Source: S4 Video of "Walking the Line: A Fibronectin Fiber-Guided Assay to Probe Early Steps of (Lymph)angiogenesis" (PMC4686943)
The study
The authors coat microcarrier beads with a confluent layer of human endothelial cells, place them on single fibronectin fibers pulled by hand from a droplet and laid on a transparent silicone sheet, and film what the cells do, with or without the growth factors VEGF-A and VEGF-C.

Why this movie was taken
It is one of the example recordings of beads carrying human umbilical vein endothelial cells (HUVEC). It is a single phase-contrast panel with a 10x objective; cells and fiber are unlabeled, so grey levels report no marker. Beads and fibers were incubated together for 6 h before imaging. Whether growth factor was present in this recording is not stated. The printed clock is in hours:minutes and runs from 00:00 to 19:15; 78 frames over that time suggests about 15 min per frame, although the methods say 10 min. Scale bar 50 µm.

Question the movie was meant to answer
Do cells leave the bead, and if so, how do they move relative to the fiber and to one another over time?

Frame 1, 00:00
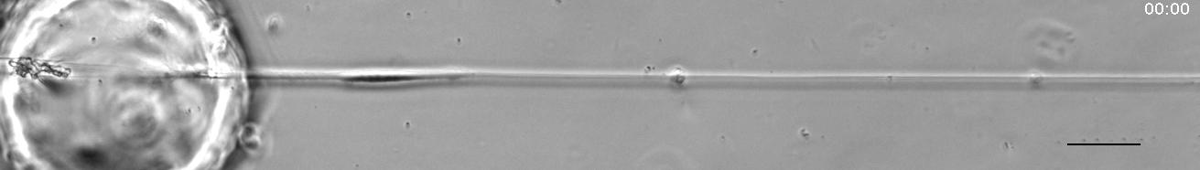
Human umbilical vein endothelial cells coat a microcarrier bead about 165 µm across, which serves as a stand-in for a parent vessel wall, and a single fibronectin fiber gives them a one-dimensional way out. In a resting monolayer, VE-cadherin junctions hold neighbours together and integrins anchor them to matrix. To leave, a cell must extend a protrusion, grip fibronectin (in endothelium mainly through α5β1 and αv integrins), pull itself forward by actomyosin contraction, and either loosen or keep its junctions with the cells behind. VEGF normally promotes this switch, but whether it was added here is not stated. The recording tests whether cells leave, and whether they then travel singly or as a connected file, the early step of sprouting.

After the 6 h pre-incubation, departure has probably already begun. A slender spindle lies along the fiber with its thick middle about 65–110 µm from the bead edge and tapers along the fiber axis, as expected of an endothelial cell stretched on a narrow adhesive track; a local thickening of the fiber is the alternative, and movement would settle it. The small round body farther out could be debris or a rounded cell. The bead's uneven rim fits a cell coat, but curvature and defocus hide individual borders, so confluence cannot be judged.

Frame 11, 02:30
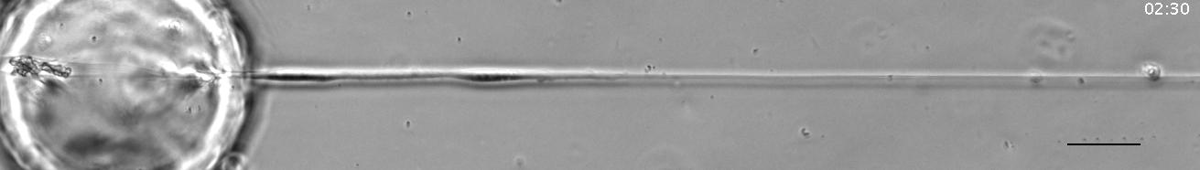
Cells are leaving the bead in succession. The spindle is now confirmed as an endothelial cell, because its thick middle, probably the nucleus region, has advanced about 75 µm along the fiber. It covered roughly 25 µm in the first half of the interval and 50 µm in the second, while its tapered front stayed extended ahead. This fits a polarized cell whose front keeps forming new fibronectin adhesions as actomyosin brings the body forward.

A second cell body emerges at the bead edge by about 01:45 and follows some 120–130 µm behind the leader, a little more slowly. The fiber between them looks thickened, so thin processes may link them, but phase contrast cannot show whether a VE-cadherin junction persists. On the bead, folds increasingly converge where the fiber exits, probably as cells gather there or the layer is pulled toward it. The earlier round body was gone by 00:30, which favours loose debris or an unattached cell.

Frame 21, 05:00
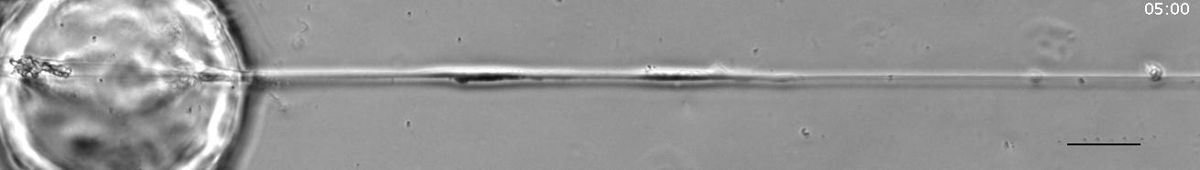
Both endothelial cells are migrating persistently away from the bead as a spaced file. Each body advances about 120 µm in 2.5 h, roughly 50 µm/h, without visibly reversing. The follower gains slightly at first, closing the gap from about 130 to 115–120 µm. After 04:15 it slows while the leader continues, and the spacing reopens to about 130 µm. A nearly constant gap could reflect mechanical coupling through the thin processes between them, but two independent cells moving at similar speeds on the same track would look alike.

The leader's tapered front advances with its body, as expected if new fibronectin adhesions form ahead while the rear releases. It pushes out a small sideways bump at 03:45 and a thin ruffle near its front at 05:00. Such protrusions probably find too little adhesion off the fiber to redirect the cell.

No third cell body has emerged. Shifting folds on the bead suggest the remaining cells are active, and a dark strand at the fiber exit may be another cell stretching outward.

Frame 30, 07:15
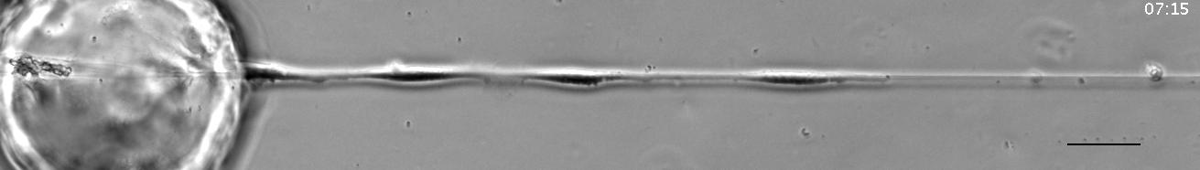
A third endothelial cell has joined the file, and a fourth dark body, probably the next cell, sits at the fiber exit by 07:15. From 05:15 to 06:00 the third cell spreads a broad lamella with fine spikes off one side of the fiber near the bead and barely advances. By 06:30 that lamella has shrunk to a thin tether. A fan rises on the opposite side at 06:45–07:00 and is largely withdrawn by 07:15, leaving a spindle. This strengthens the earlier idea that sideways protrusions, probably Rac-driven actin sheets, find too little stable adhesion off fibronectin and are pulled back.

Once off the bead edge, the third cell moves about 55–60 µm in the hour from 06:15, and it keeps that pace while fanned, so a sideways sheet does not by itself stop travel along the fiber. The two cells ahead have slowed: the leader covers about 80 µm and the second about 60 µm over 2.25 h, widening their gap to nearly 150 µm. The third cell closes to about 110 µm behind the second. These changing gaps argue against rigid coupling, though stretchable links through the thin processes remain possible.

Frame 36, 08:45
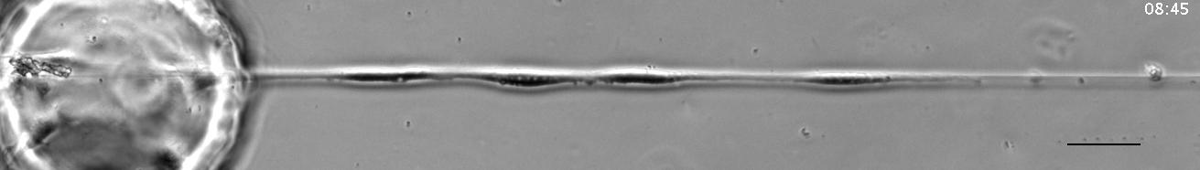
The file is compressing from behind as its front cells slow. The dark body at the exit is confirmed as a fourth endothelial cell: it enters the fiber by 07:30 and covers roughly 80 µm in 1.5 h, against about 75 for the third, 45 for the second and 30 for the leader. The second-to-third gap shrinks from about 110 to 80 µm, again arguing against rigid coupling. The leader's thin front process nevertheless lengthens, so its body lags behind continuing protrusion, perhaps because rear release or contraction is limiting.

The third cell's earlier narrowing was only temporary. It throws a fan about 40 µm off one side by 07:45, retracts it by 08:00, then sends another off the opposite side at 08:15. Its body jumps about 20 µm as the first fan goes out and 12–18 µm whenever a fan is drawn in, but gains only about 1–6 µm while one is enlarged or swapped for the other side. Lateral actin sheets may therefore interrupt forward travel for a few minutes at a time, without a simple trade-off between the two.

Dark patches shift on the bead, probably as remaining cells rearrange, but no fifth body has emerged.

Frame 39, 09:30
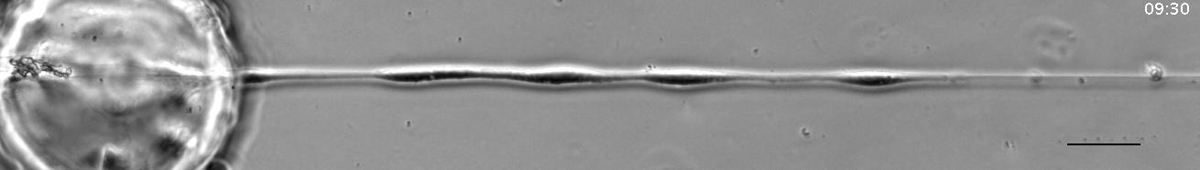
A fifth endothelial cell is probably leaving the bead, so the coat continues to feed cells onto the fibronectin. A dark body just inside the rim near the fiber exit fades by 09:15, as a dark taper appears at the exit and thickens by 09:30. This would fit one cell stretching outward, although defocus on the bead obscures the handover.

On the fiber, the fourth cell is fastest, advancing about 30–35 µm in 45 min, while the third gains only about 20 µm. Their bodies close from roughly 95 to 80 µm, and their tapered ends now meet or overlap. Contact would allow a VE-cadherin junction to form, but none can be resolved here. The third cell has withdrawn its fan, leaving a stub that disappears by 09:30.

The second cell gains slightly on the leader, whose front process no longer clearly lengthens as its body creeps forward. That suggests protrusion at the tip has also slowed, at least briefly.

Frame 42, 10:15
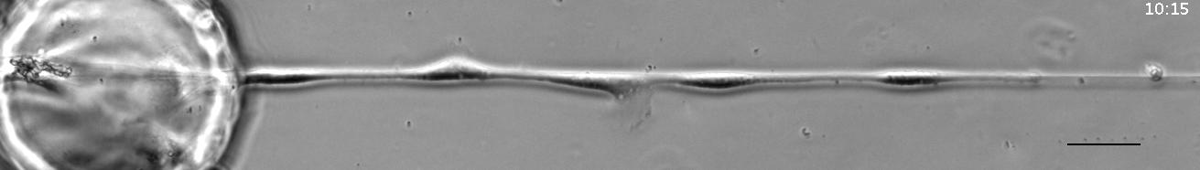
The coat has now supplied a fifth endothelial cell: the taper at the exit fills out into a spindle about 50 µm long, still touching the bead edge at 10:15. This supports the handover suspected earlier.

Compression of the file has paused. The leader and second cell each advance about 25 µm in 45 min, holding their gap near 130 µm, and the leader's body has picked up speed again. The fourth has slowed to about 20 µm, no longer gaining on the third.

The third and fourth cells are protruding sideways again. The fourth fans off one side at 09:45, withdraws by 10:00, then bulges off the opposite side. The third ruffles off both sides of its front, then keeps one fan reaching about 30 µm. Rac-driven sheets may be diverting effort from forward travel, though contact between these close neighbours could also slow the fourth and provoke fanning. Thin material still connects them, but a junction cannot be resolved.

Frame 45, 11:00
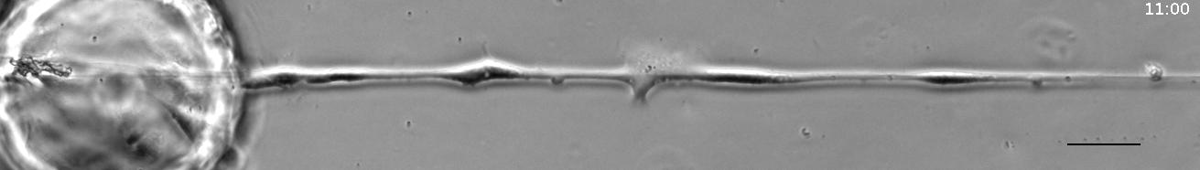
The bead is probably releasing a sixth endothelial cell. As the fifth cell advances about 35–40 µm, a second dark swelling separates behind it at the fiber exit by 10:45–11:00, though one long, two-lobed cell could look similar.

The third cell switches between travelling and spreading. It carries its fan forward until 10:30, has withdrawn it by 10:45 and lies as a spindle almost touching the second cell. By 11:00 it has probably flattened: its dark body is no longer distinct, while a granular lamella spreads off one side and a short forked stub off the other. Contact could have triggered this through contact inhibition of locomotion, but its earlier fans suggest spontaneous switching too.

The leader gains about 25 µm and the second about 15, so their gap widens to about 140 µm, with no sign of rigid coupling. The fourth gains about 20 µm despite its persistent side bulge.

On the bead, an oblique dark band sharpens by 10:45, either a stretching cell or a fold in the layer.

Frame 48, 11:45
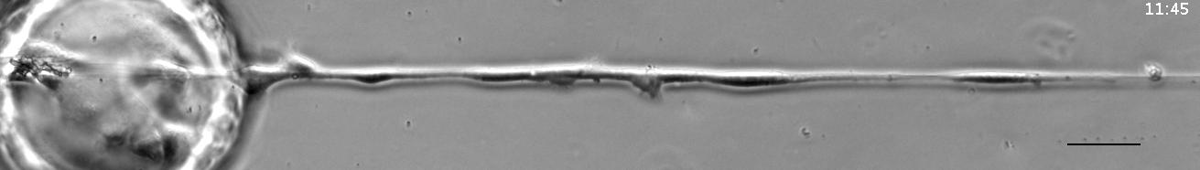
The sixth endothelial cell is now confirmed: by 11:15 it is clearly separate from the fifth at the fiber exit. Before moving far, it spreads short fans off both sides, then draws one in by 11:45. Dark material at the bead edge may be its rear or another cell.

The fourth cell loses its persistent bulge by 11:30 and becomes a long spindle. Its thick body gains about 20 µm, all before 11:30 and no more than in the previous interval, so narrowing did not make it travel faster overall. By 11:45 ruffled material fills the fiber between it and the third cell; this could be the fourth's front reaching forward or the third's rear. The third cell regains a dark spindle at 11:15, but has flattened again by 11:30 and hardly advances.

The second cell also nearly stalls, gaining only 5–10 µm, while the leader covers about 30 and widens their gap to roughly 165 µm. The leader therefore does not appear to be dragging the file, although slack or stretchable processes could remain. On the bead, the oblique band shifts and broadens as neighbouring patches change, favouring active cells over a fixed fold.

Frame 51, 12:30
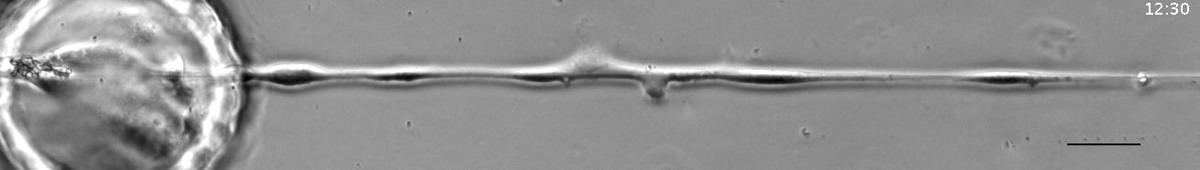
The endothelial file has slowed at its front while its rear keeps moving. In 45 min the leader's body creeps only about 5–10 µm and the second cell's about 10. The fourth gains about 20 µm, nearly all after 12:15, and the fifth 20–25. The leader's stall could reflect weaker protrusion or rear release, but phase contrast cannot separate these.

At the exit, the sixth cell's fan shrinks while a rounded dark body bulges at the bead edge behind it at 12:00. The two lobes move together and form one thick spindle by 12:30. Either the sixth cell is gathering its rear forward, or a seventh cell has come out against it; a body-sized bulge at the rim favours a second cell, but the border between them is lost.

The third cell fans off one side at 12:00, narrows by 12:15, then extends a stub again without lasting progress. On the opposite side, a lamella grows to about 25 µm between the third and fourth bodies. It could be the third's rear or the fourth's front, so contact-induced spreading remains only a possibility.

Patches on the bead keep shifting, consistent with active cells.

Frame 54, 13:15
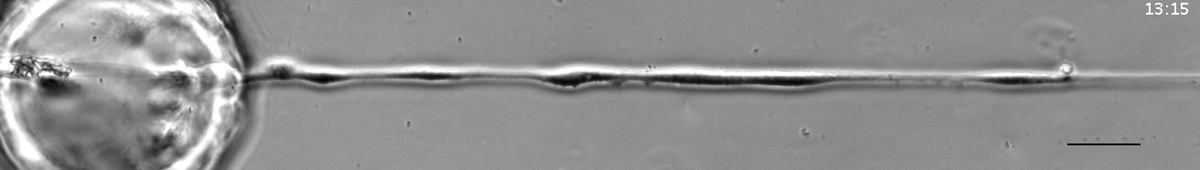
The bead has probably supplied a seventh endothelial cell. The thick spindle at the exit becomes two-lobed at 13:00, and by 13:15 a compact body sits about 30 µm behind the advancing sixth, as expected if two cells had been overlapping there. Dark patches and fine ridges also rearrange on the bead near the exit, suggesting active cells there.

The third cell region has drawn in its sideways protrusions. The broad lamella between the third and fourth cells narrows to a thin forked process at 12:45, while another appears nearer the second cell; both are gone by 13:00. As before, sheets off the fibronectin probably lack lasting adhesion. The third cell then elongates until its dark body runs into the second's. They now touch or overlap, but no junction can be resolved.

The front remains slow: the leader and second cell gain only about 5–10 µm, against about 15–20 for the fourth and fifth and 20 for the sixth, so the file keeps compressing.

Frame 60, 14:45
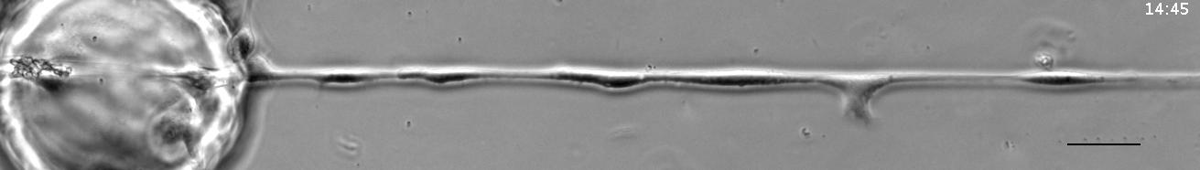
Departure of the newest endothelial cell has stalled at the exit, and it may have partly reversed. The compact seventh body slides back about 10–15 µm from 13:30 and thins to a peak at 14:00. By 14:15 a dark body sits on the rim beside the exit, joined to the fiber by a thin sheet, while some dark material stays on the fiber itself. Either the seventh cell has climbed back to the rim and left its base behind, or it remains flattened on the fiber and the rim body is another cell. Adhesion or tension with the remaining coat could hold it there.

Activity has shifted to the front of the file. The leader recovers, gaining about 30 µm, mostly after 13:45, while the third gains about 25, the fourth 15–20 and the second about 40 µm. The fifth nearly stalls, and the sixth gains only about 15 µm, with a brief backward step.

The second cell's body separates from the third's, so their contact did not lock them together, though thin processes may remain. The second then flattens and throws a fan about 30 µm off the fiber. The fourth keeps advancing while its own fan is out and has withdrawn it by 14:15.

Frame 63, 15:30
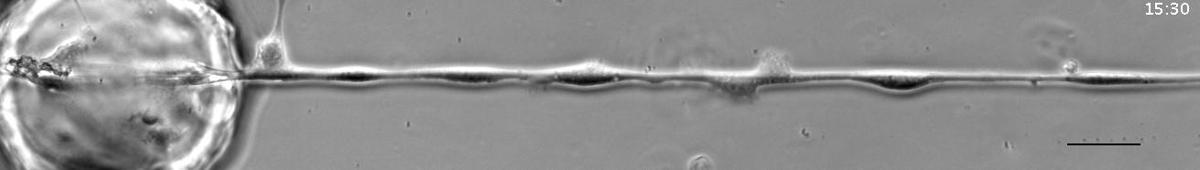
The file is pulling apart: the front endothelial cells move outward while the fourth backs up. Its outward edge draws in about 20 µm toward the bead as its bead-facing edge stays put, so the cell shortens and its thick body slips 10–20 µm. The fifth gains about 20 µm, closing their gap from over 100 to about 80 µm. Contact with the third or pull from behind could trigger this, but neither is required: single cells on fibronectin lanes also switch direction spontaneously (PMC11062138).

The second cell withdraws its fan by 15:00, rounds up into a thick spindle and advances about 25–30 µm. The leader gains about 35 µm, mostly after 15:00. The third creeps forward until 15:15, then flattens with fans off both sides by 15:30.

Two cells now share the exit. A dark spindle lengthens along the fiber from the rim, while the rim body moves about 20 µm outward and sits as a rounded, granular cell beside it, with a thin process stretching sideways out of view. They are probably a seventh and an eighth cell, though which one first emerged cannot be told. The sideways process probably grips something off the main fiber, perhaps stray fibronectin, which could hold that cell there. The sixth cell ahead barely advances.

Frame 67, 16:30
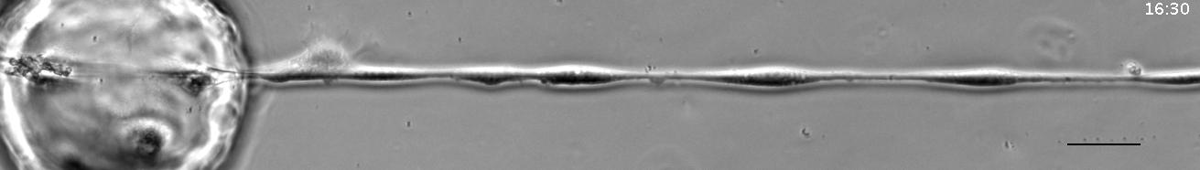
The front of the endothelial file is pulling away while its middle bunches. The leader and second cell each advance about 50–55 µm in an hour, back near their early speed. The third spreads spiky fans off both sides at 15:45, then narrows to a spindle by 16:15 and gains only about 15 µm. The fourth slips 5–10 µm farther toward the bead, and a protrusion on its bead-facing side reaches about 20 µm off the fiber at 16:00; this is withdrawn by 16:15 and the cell then holds its place. With the fifth approaching, their gap shrinks to about 60 µm.

The two cells at the exit are leaving together. The rounded eighth cell's sideways process shortens by 15:45 and is gone by 16:00, probably as a weak off-fiber adhesion releases. It flattens, moves about 35 µm outward and spreads a fan that reaches over the sixth. Beneath it the seventh lies as a dark spindle about 45 µm long, whose rear has come off the rim by 16:30.

On the bead, a bright round body appears at 15:45, then looks lobed and dark. It could be a cell rounding for division or dying, or a drifting cell that landed. A dark body inside the exit may be the next migrant.

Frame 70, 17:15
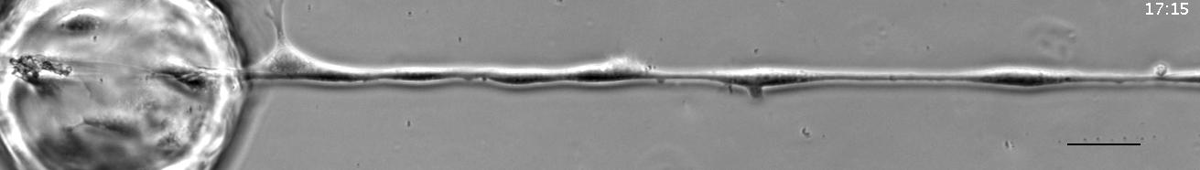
The outermost of the two endothelial cells at the exit, the eighth, has re-anchored itself off the fiber, so its release was temporary. Its fan draws back about 30 µm toward the bead and narrows into a tall, thin process with concave sides, suggesting tension. The dark spindle beneath it, the seventh cell, meanwhile extends 10–15 µm outward. Their opposite movements show that these are two cells and that one can travel along the fiber beneath another.

The file is now splitting around the third cell. It spreads a fan at 17:00, swaps it for an opposite-side stub by 17:15, and slips back perhaps 5–10 µm. Meanwhile the second gains about 25–30 µm, widening their gap to nearly 180 µm. The fourth and fifth gain about 20 µm each and the sixth about 25. The fifth also fans and retracts, then regains a spindle. The leader is largely out of view.

On the bead, the earlier round body fades among elongated patches, while another rounded body elongates by 17:15. Respreading, possibly after division, would fit better than death, but no daughter pair is resolved.

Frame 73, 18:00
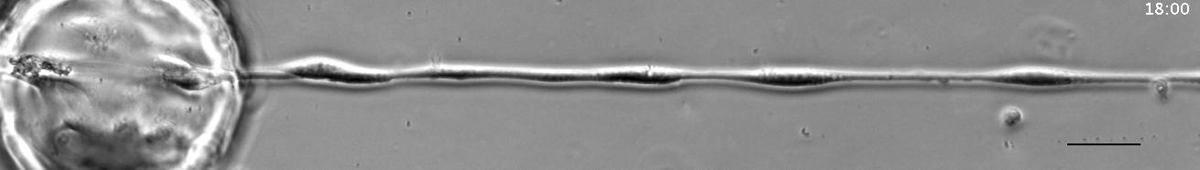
The two endothelial cells nearest the bead have cleared the exit together. The eighth cell's tall off-fiber process is gone by 17:30, and its body draws down onto the seventh, so that they form one thick mass about 70 µm long. By 18:00 two tiers show: an upper bulge toward the bead, probably the eighth, and a lower spindle reaching outward, probably the seventh. Their rear has narrowed and pulled away, exposing about 25 µm of thin strand behind it, as expected when contraction follows release of weak lateral adhesions.

Most of the file narrows and moves together. The third cell withdraws its stub by 17:30 and the fourth its fan by 17:45, and each advances about 20 µm, reversing the third's slip. The fifth and sixth advance similarly but flatten. The second gains only 5–10 µm, so the third closes to about 165 µm behind it.

On the bead, the dark body inside the exit shifts and bends, then by 18:00 tapers toward the fiber, probably the next migrant polarizing. It has not left.

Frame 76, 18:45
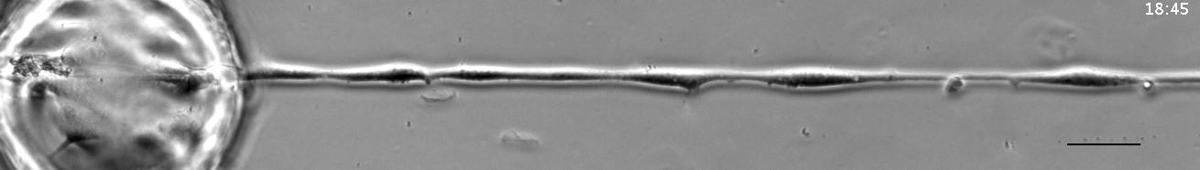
The file has probably gained a cell by division on the fiber itself, not only by departure from the bead. The upper bulge of the thick mass nearest the exit, probably the eighth cell, is replaced at 18:15 by two similar round bodies, each about 15–17 µm across and about 25 µm apart along the fiber, beside the lower spindle, which stays elongated. By 18:30 the round pair has flattened. Rapid respreading fits daughters after cytokinesis better than death, and a HUVEC in another recording of this study passes from spindle to round pair to respread cells in the same two frame steps, though here too the rounding itself fell between frames. In other cells, adhesions are dismantled before mitosis (PMC6122981), and on fibronectin lines the spindle aligns with the line (PMC4910015), as this pair does. One probable daughter spreads back to the bead edge by 18:45, while the other blurs into its neighbour.

Ahead, the second cell gains about 30 µm, the fourth about 20 and the third 10–15. The third fans sideways at 18:30, then narrows; the sixth's fan also thins and disappears. The migrant inside the exit thickens but has not left.

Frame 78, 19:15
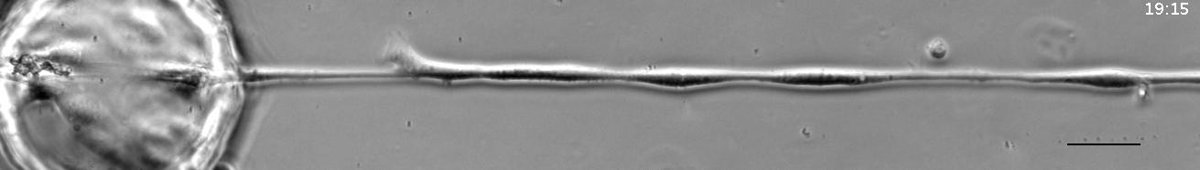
The rear of the endothelial file has let go of its bead. At 18:45 the probable daughter still reached the rim. By 19:00 only a faint fan remains there, and by 19:15 about 100 µm of thin strand lies exposed behind the last crowded cells. Rear adhesions probably released and contraction gathered the cell forward, although it could have partly retreated onto the bead; its merging with neighbours hides which. The last cell spreads a spiky fan at 19:00, and by 19:15 a fan trails off its bead-facing end.

Ahead, the second cell gains about 10 µm and the third and fourth only about 5 each; the fourth extends and withdraws a side stub.

On the bead, a thin tether to the rim disappears and a smooth area enlarges behind a curved edge, suggesting the coat is retracting and perhaps exposing bare bead. The dark body inside the exit never leaves. Cells therefore depart repeatedly and follow the fiber as a loose, stretchable file with changing gaps; whether junctions persist remains unresolved.

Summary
Human umbilical vein endothelial cells leave a coated bead, a stand-in for a vessel wall, along one fibronectin fiber. Each cell probably grips the fiber through integrins, extends a front and pulls its body forward by actomyosin contraction. One cell was already out at 00:00. The second emerged by 01:45, the third and fourth were on the fiber by 07:30, the fifth by 10:15 and the sixth by 11:15. A seventh body appeared at 13:15 and stalled at the exit. By 15:30 two cells shared the exit, one on the fiber and one beside it, and both had cleared it by 18:00. The leader moved about 30–50 µm/h in the first five hours, slowed to about 10 µm/h around 12:30, then recovered to about 50 µm/h by 16:30 and left view. Cells behind it alternated between narrow spindles and sideways lamellae that were repeatedly withdrawn, probably for lack of lasting adhesion off the fiber. A probable division at 18:15 added a cell. By 19:15 about 100 µm of thin strand lay exposed behind the last cells.

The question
Yes, cells leave the bead: one spindle at 00:00 becomes four at 08:45, six by 12:30 and probably eight by 18:00. They follow the fiber, mostly outward, with sideways protrusions that do not redirect them. Relative to one another they form a loose file. Gaps range from near contact to almost 180 µm, the third cell repeatedly stalls, and the fourth slips back about 20 µm between 15:00 and 16:15. The movie answers departure and guidance clearly, but the cells' relation to one another only partly. Changing gaps argue against rigid coupling but not against collective migration, since the same study shows lymphatic pairs that it calls collective while their distance changes. Phase contrast cannot show whether junctions or stretchable processes link the cells. It cannot test growth-factor dependence, because treatment is unstated and there is no comparison.

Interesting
Cells probably divide on the fiber. Two similar round bodies appear at 18:15 and respread by 18:30, so proliferation could lengthen the file. I am fairly confident, because a HUVEC in the study's S5 recording goes through the same sequence at the same pace, although the rounding fell between frames here. A histone reporter with faster imaging would show mitosis and its axis.

Spreading does not simply trade off against travel. The third cell kept moving while fanned at 06:45–07:00, and across their tracks the third and fourth cells took no shorter steps when more was spread off the fiber. A lone HUVEC in the S2 recording also fans repeatedly while travelling at over 100 µm/h, so contact with neighbours is not needed for fanning. I am fairly confident of this, less of what switches the sheets on. A Rac biosensor comparing isolated and touching cells, with local Rac photoactivation, could test it.

Departure can stall, perhaps through tethering. The seventh body slides back at 13:30–14:00, and a cell at the exit anchors off the fiber at 15:30 and again at 17:15, releasing each time, while another moves outward beneath it. Tension from the coat or stray fibronectin could hold cells back. I am confident that two cells were there, but not which of them first emerged or whether one truly returned to the bead. Labelled fibronectin, mosaic cell labels, VE-cadherin imaging and laser cutting of the processes would test this.

